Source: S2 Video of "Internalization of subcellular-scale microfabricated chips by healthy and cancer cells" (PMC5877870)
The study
The authors made micron-scale silicon-chip test structures ("tags") in four lateral sizes, as non-functional models of future wireless RFID sensors. They added them to cultures of several cancer cell lines and normal fibroblasts, without lipofection or special surface functionalization, and filmed how cells and tags interact.

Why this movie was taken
It is one of the bright-field time-lapses of mouse melanoma cells (B16-F10) with a tag, here the largest size, 9 × 21 µm and about 1.5 µm thick. A tag consists of two stacked layers of spiral aluminium coil encapsulated in silicon oxide. Tags suspended in PBS were added to cells in glass-bottomed wells at about one tag per five cells, in DMEM at 37 °C and 5% CO2. Single panel, grey-scale transmitted light, no fluorescent marker. Cultures were imaged for several hours; the frame interval and duration of this movie are not stated. No clock or scale bar is visible in the frames supplied; the tag's nominal size is the only size guide.

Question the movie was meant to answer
What happens between a melanoma cell and a tag of this size over time, and where is the tag relative to the cell?

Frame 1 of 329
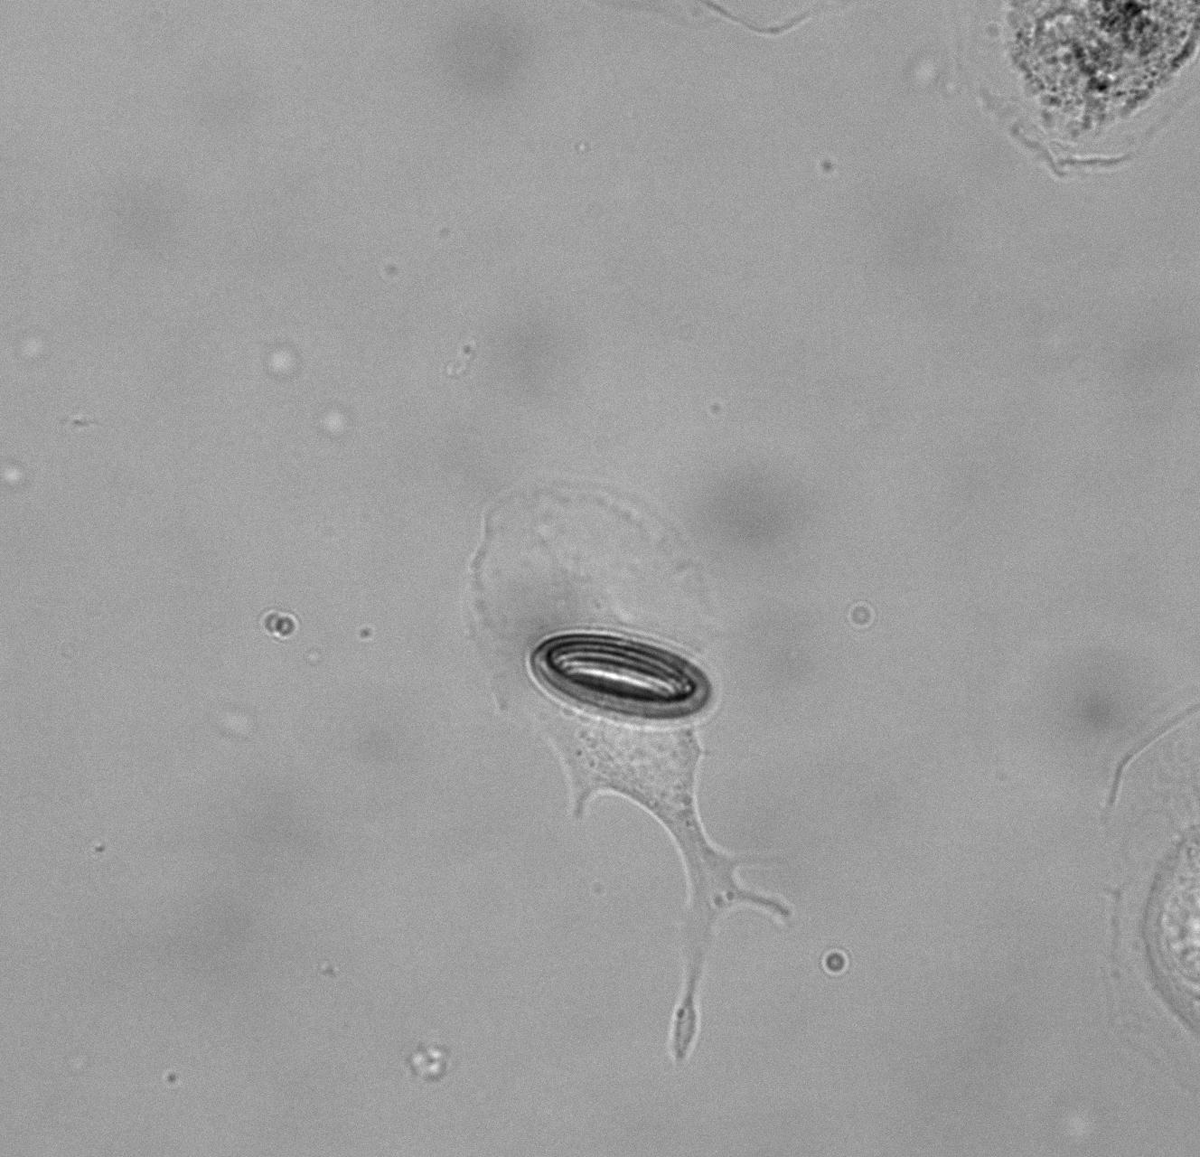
A B16-F10 melanoma cell is a motile, adherent cell. Such cells normally crawl by polymerising actin to push out a thin lamellipodium, gripping the substrate through integrin adhesions, and using actomyosin contraction to pull the body and rear along. The same actin and membrane machinery can ruffle over and engulf particles, although melanoma cells are not professional phagocytes. The experiment offers this machinery a stiff, oxide-coated object that can be neither deformed nor digested, and asks whether the cell ignores, carries or internalises it.

The central cell is already polarised and in contact with the tag. It spreads a broad, thin lamella with a slightly ruffled margin on one side of the tag. On the other, granular, vesicle-rich cytoplasm narrows into a long, branched tail with concave edges, as expected of a rear under tension between adhesions. The tag lies roughly flat across the junction of the two, and at 21 µm it is about a third of the cell's length. No nucleus is clear; the tag may be hiding it. One focal plane cannot show whether the tag is inside or resting on top, so coordinated movement will be informative. The neighbours at the field's edge have no visible tag, and one is densely granular, perhaps with melanin.

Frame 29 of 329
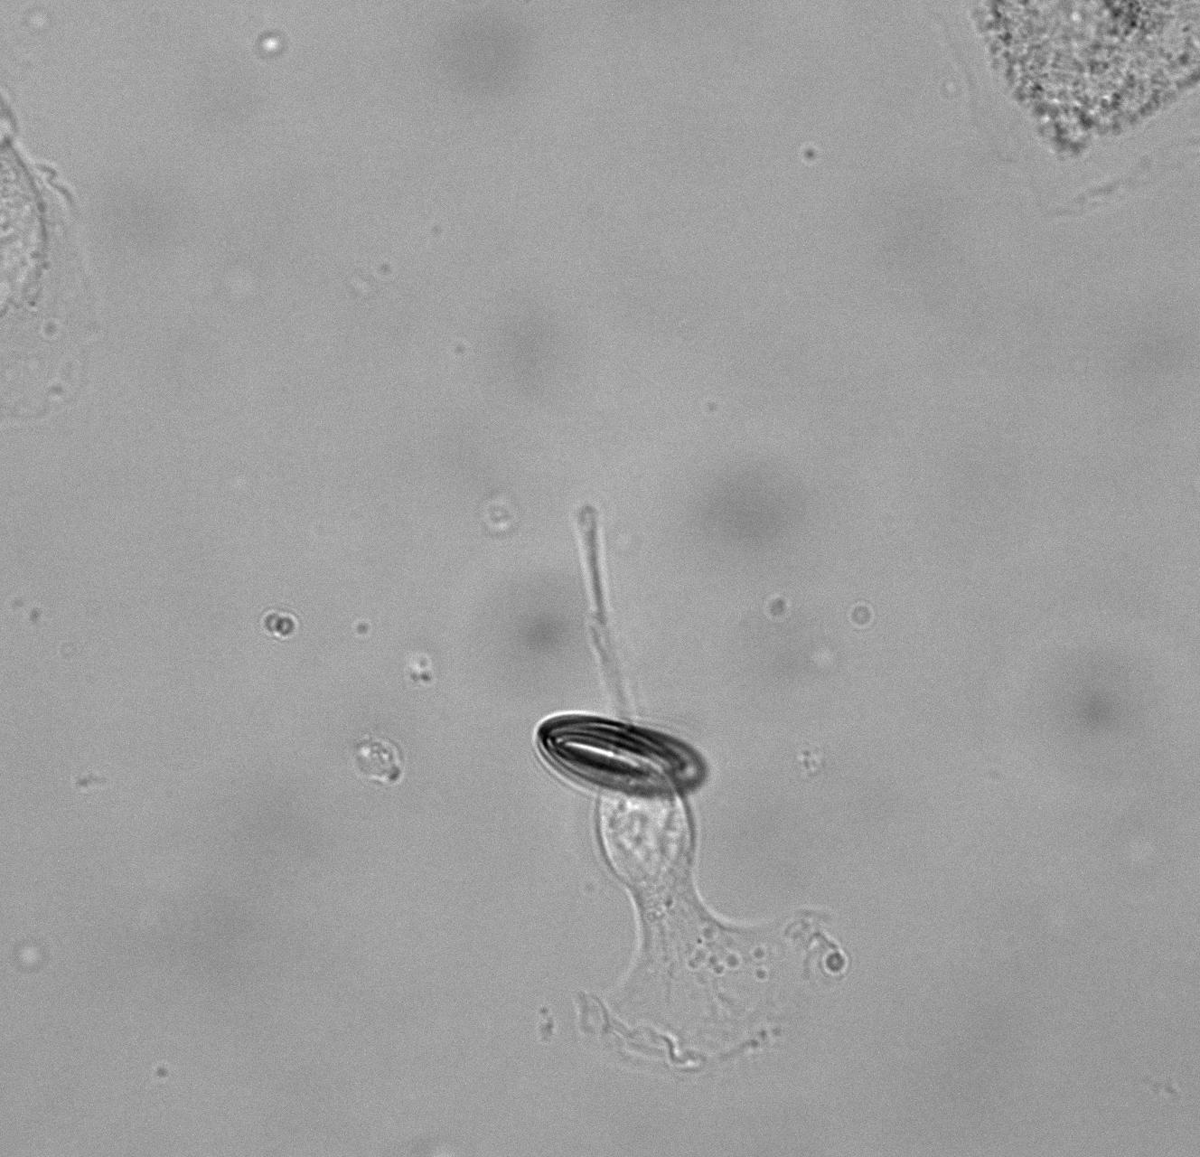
The cell has reversed its polarity and is towing the tag behind its new front. The original lamella ruffled and collapsed while the branched tail filled in with a thin sheet, then opened into a broad fan. The old front is now a slender trailing process, probably held by residual adhesions as actomyosin pulls the rear in. This probably reflects Rac-driven actin assembly switching ends, whether spontaneously or because of the tag's load. The new front's margin is now folded and slightly withdrawn, so protrusion is faltering.

The tag first shifted toward the collapsing lamella, then followed the cell body back by nearly its own length, turning and tilting on the way. This coordinated movement indicates firm attachment, but not internalisation: both ends overhang the narrow cell body with no visible cytoplasm around them, which favours surface attachment, although a tight membrane sleeve would be hard to see. The rounded compartment emerging beside the tag probably contains the previously hidden nucleus.

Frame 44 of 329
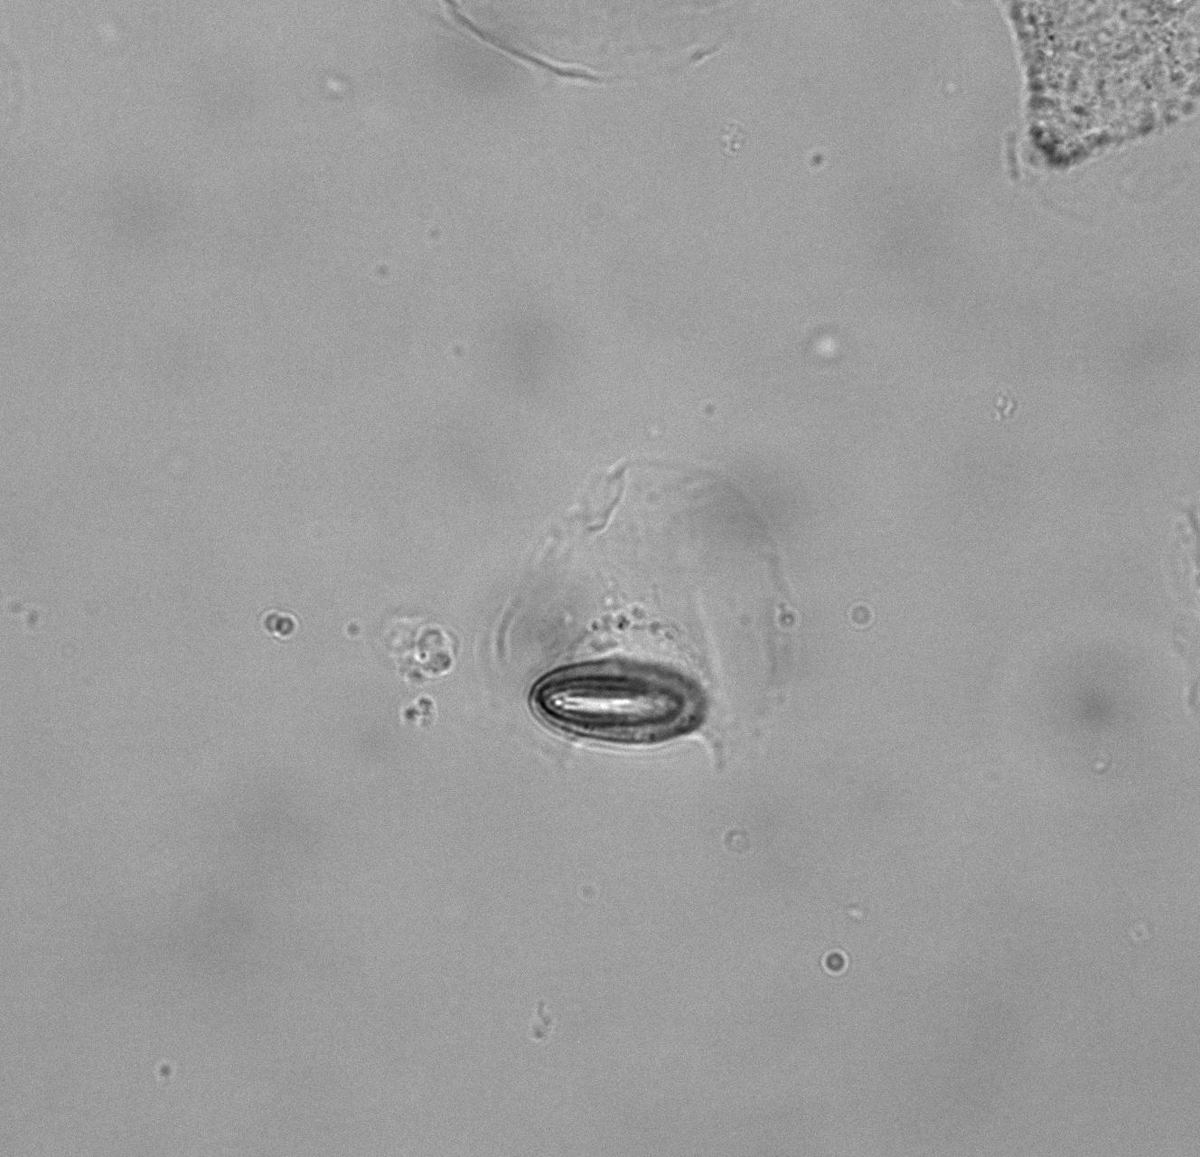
The cell has reversed polarity again, using its old trailing process as the base of a new front. That process widened into a thin sheet while the opposite fan was still narrowing, so the two ends competed before one won. The losing fan became a tapered tail slowly, then shortened abruptly, leaving short processes behind the tag. This is what adhesion release followed by actomyosin contraction would produce. The retained process probably offered ready-made adhesions for renewed actin-driven protrusion.

Vesicle-rich cytoplasm moved past the tag: vesicles lay on the tail side, then on both sides, and now cluster on the new front side. The tag swivelled back and forth but ended displaced by less than half its length, so it is tethered yet not locked to the cytoplasm, like cargo pivoting on limited surface contact. The body is now compact around it and the clear overhang has diminished, but one focal plane cannot distinguish cytoplasm beneath the tag from engulfment. The nucleus is probably hidden again.

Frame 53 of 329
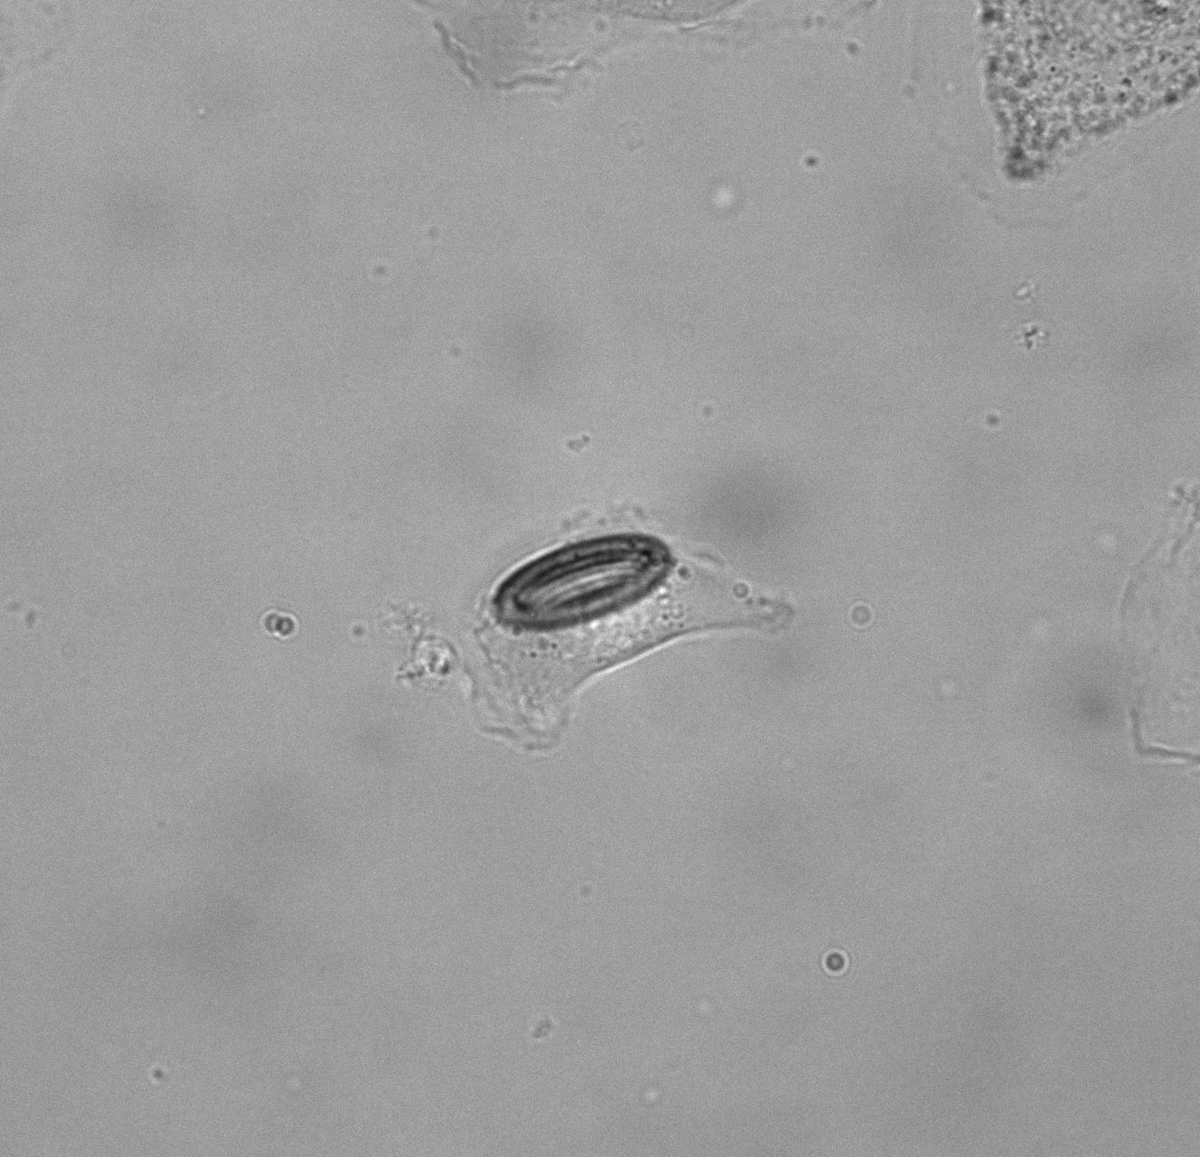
The cell has lost its single dominant front and is repolarising sideways. The broad lamella ruffled and folded back while smaller ruffling lobes formed on either side of the tag, so protrusion was split between competing sites. One lobe then narrowed into a tapered arm with a small ruffled tip, while the other remains a broader sheet. The smooth concave edge between them suggests actomyosin tension between two adhesion sites. Probably no site has yet won the actin-driven protrusion. Tagless neighbours ruffle too, so this activity need not be a response to the tag.

The tag moved by about two-thirds of its length toward the collapsing front and swivelled, while the vesicles ended up on its opposite side. It has therefore crossed much of the cell body, which strengthens the case for mobile tethering. Midway, cytoplasm and ruffles showed on all sides of the tag, but now only a faint fringe lies beyond its leading side. A cell spread beneath the tag could produce this as easily as engulfment.

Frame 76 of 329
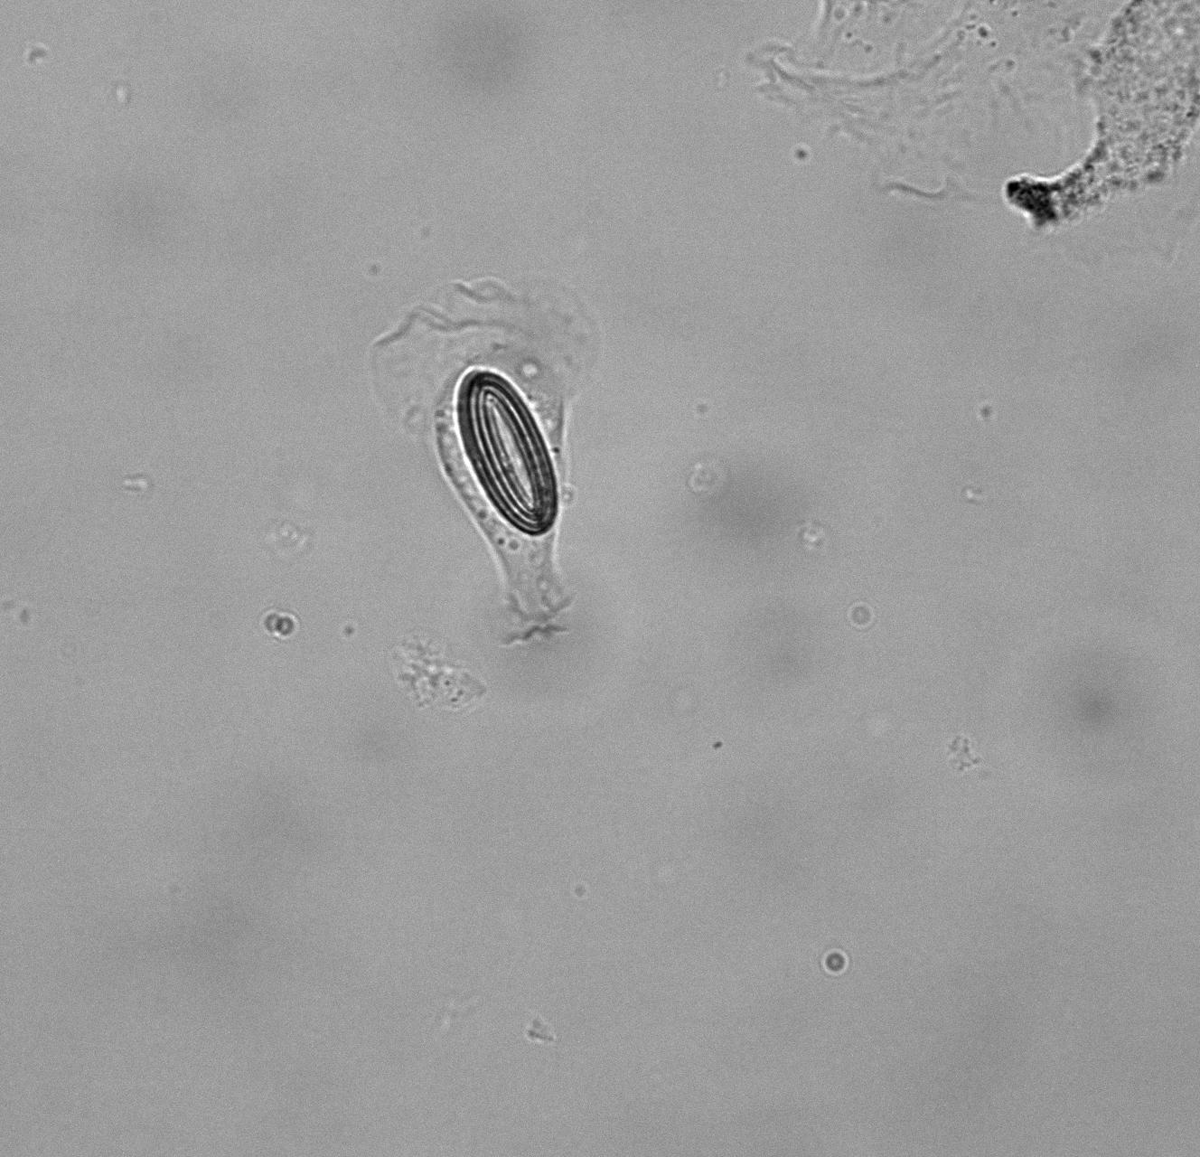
The cell has resolved its split protrusion, reversed again, and drawn the tag from its outer edge into its own outline, giving the clearest view so far of possible uptake. The tapered arm first won as the competing lobe withdrew, leaving most of the tag projecting from the rear. There it tipped steeply and was held near one end with no visible cytoplasm around the rest, so most of it was outside at that stage. Within a few frames it swung down flat, and thin ruffles appeared along its far flank, then around its free end. The arm meanwhile narrowed into a tail and retracted, the body slid in along the tag and rounded up, and the ruffles spread into the present fan; a short ruffled process formed at the rear. Actin-driven ruffles closing over the exposed end, followed by actomyosin drawing the body in, would look like this.

The tag then swivelled and moved about two-thirds of its length toward the new front. Its coil has stayed sharp and nearly full width since it levelled, although focus on stationary particles did not change, so its seating on the cell has changed. Cytoplasm now lies beyond both flanks and both ends. This favours engulfment, but a cell spread beneath a flat-lying tag would look the same. In a companion melanoma movie described as internalisation of a smaller tag (S1 Video), the tag likewise starts tilted at the cell edge and ends flat within the outline.

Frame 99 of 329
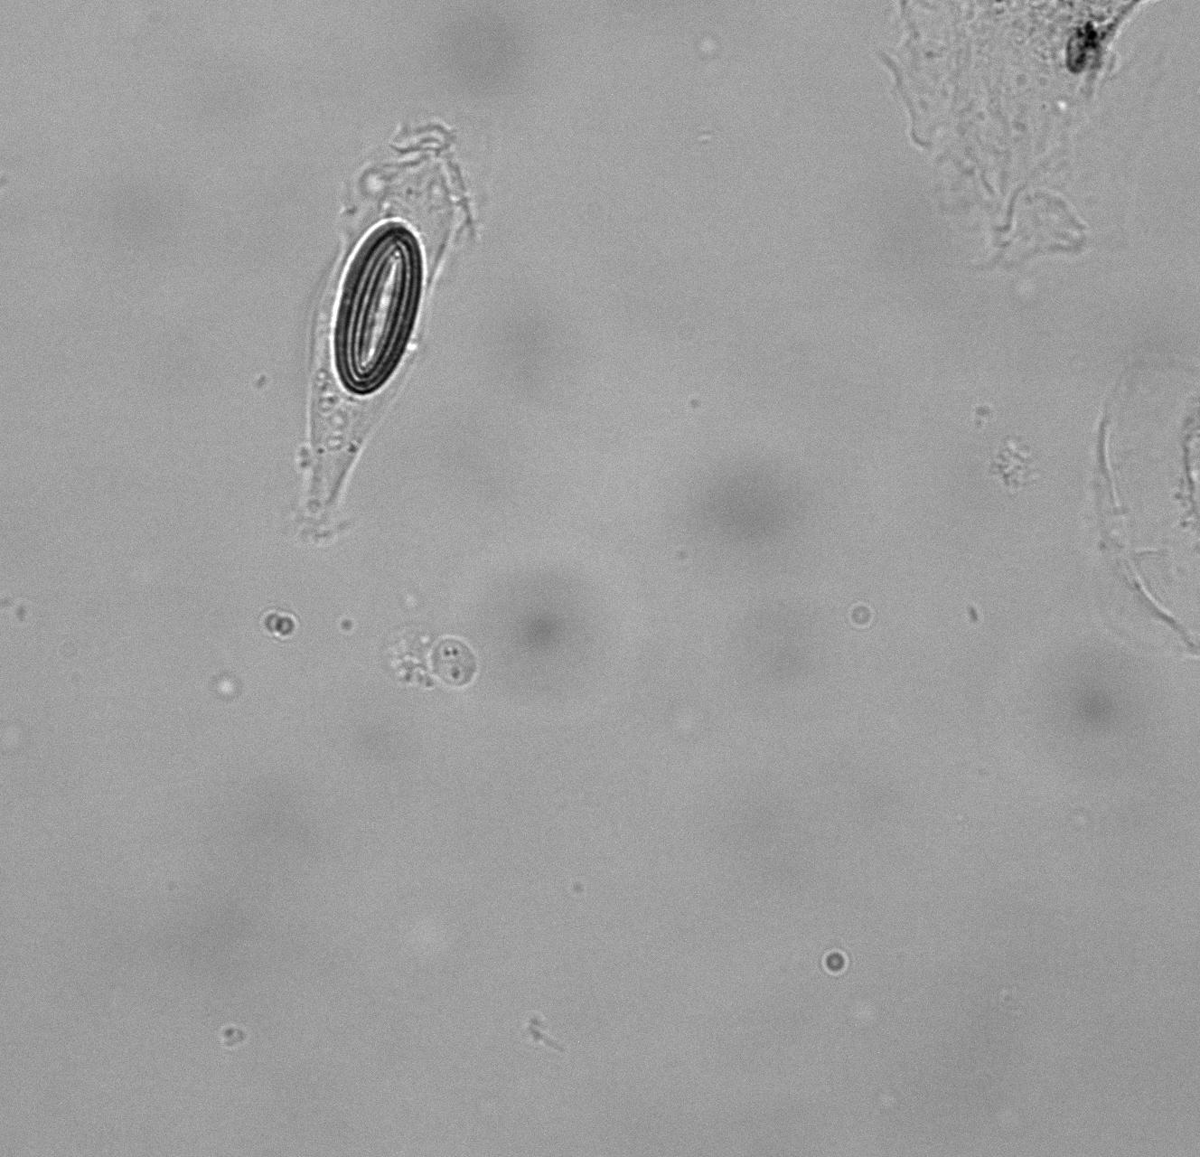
The cell made a successful step, then lost its single front and became bipolar. The ruffling lamella first flattened into a broad fan while the rear thinned into a taut tether. The tether then disappeared into the body and the fan became a crescent with the tag at its concave rear, as expected when rear adhesions release and actomyosin contracts. The crescent's convex side then drew in more gradually, leaving ruffling sheets at its two ends. These ends competed: the sheet beyond the vesicles led at first, but it has tapered and the opposite end is widening, so actin assembly is probably favouring that end now.

The step carried the tag about 1.2 tag lengths and swung it to the opposite tilt. It has since shifted little, lying nearly along the cell's axis as the cytoplasm reorganised around it. In the crescent stage one flank bordered the cell's rear with no clear cytoplasm beyond. That is weak evidence for surface attachment, because a tag of this size that the authors describe as inside another melanoma cell (S5 Video) also lies along a concave cell margin, and membrane stretched tightly over it would not show. Cytoplasm is now visible along both flanks, which fits engulfment without proving it.

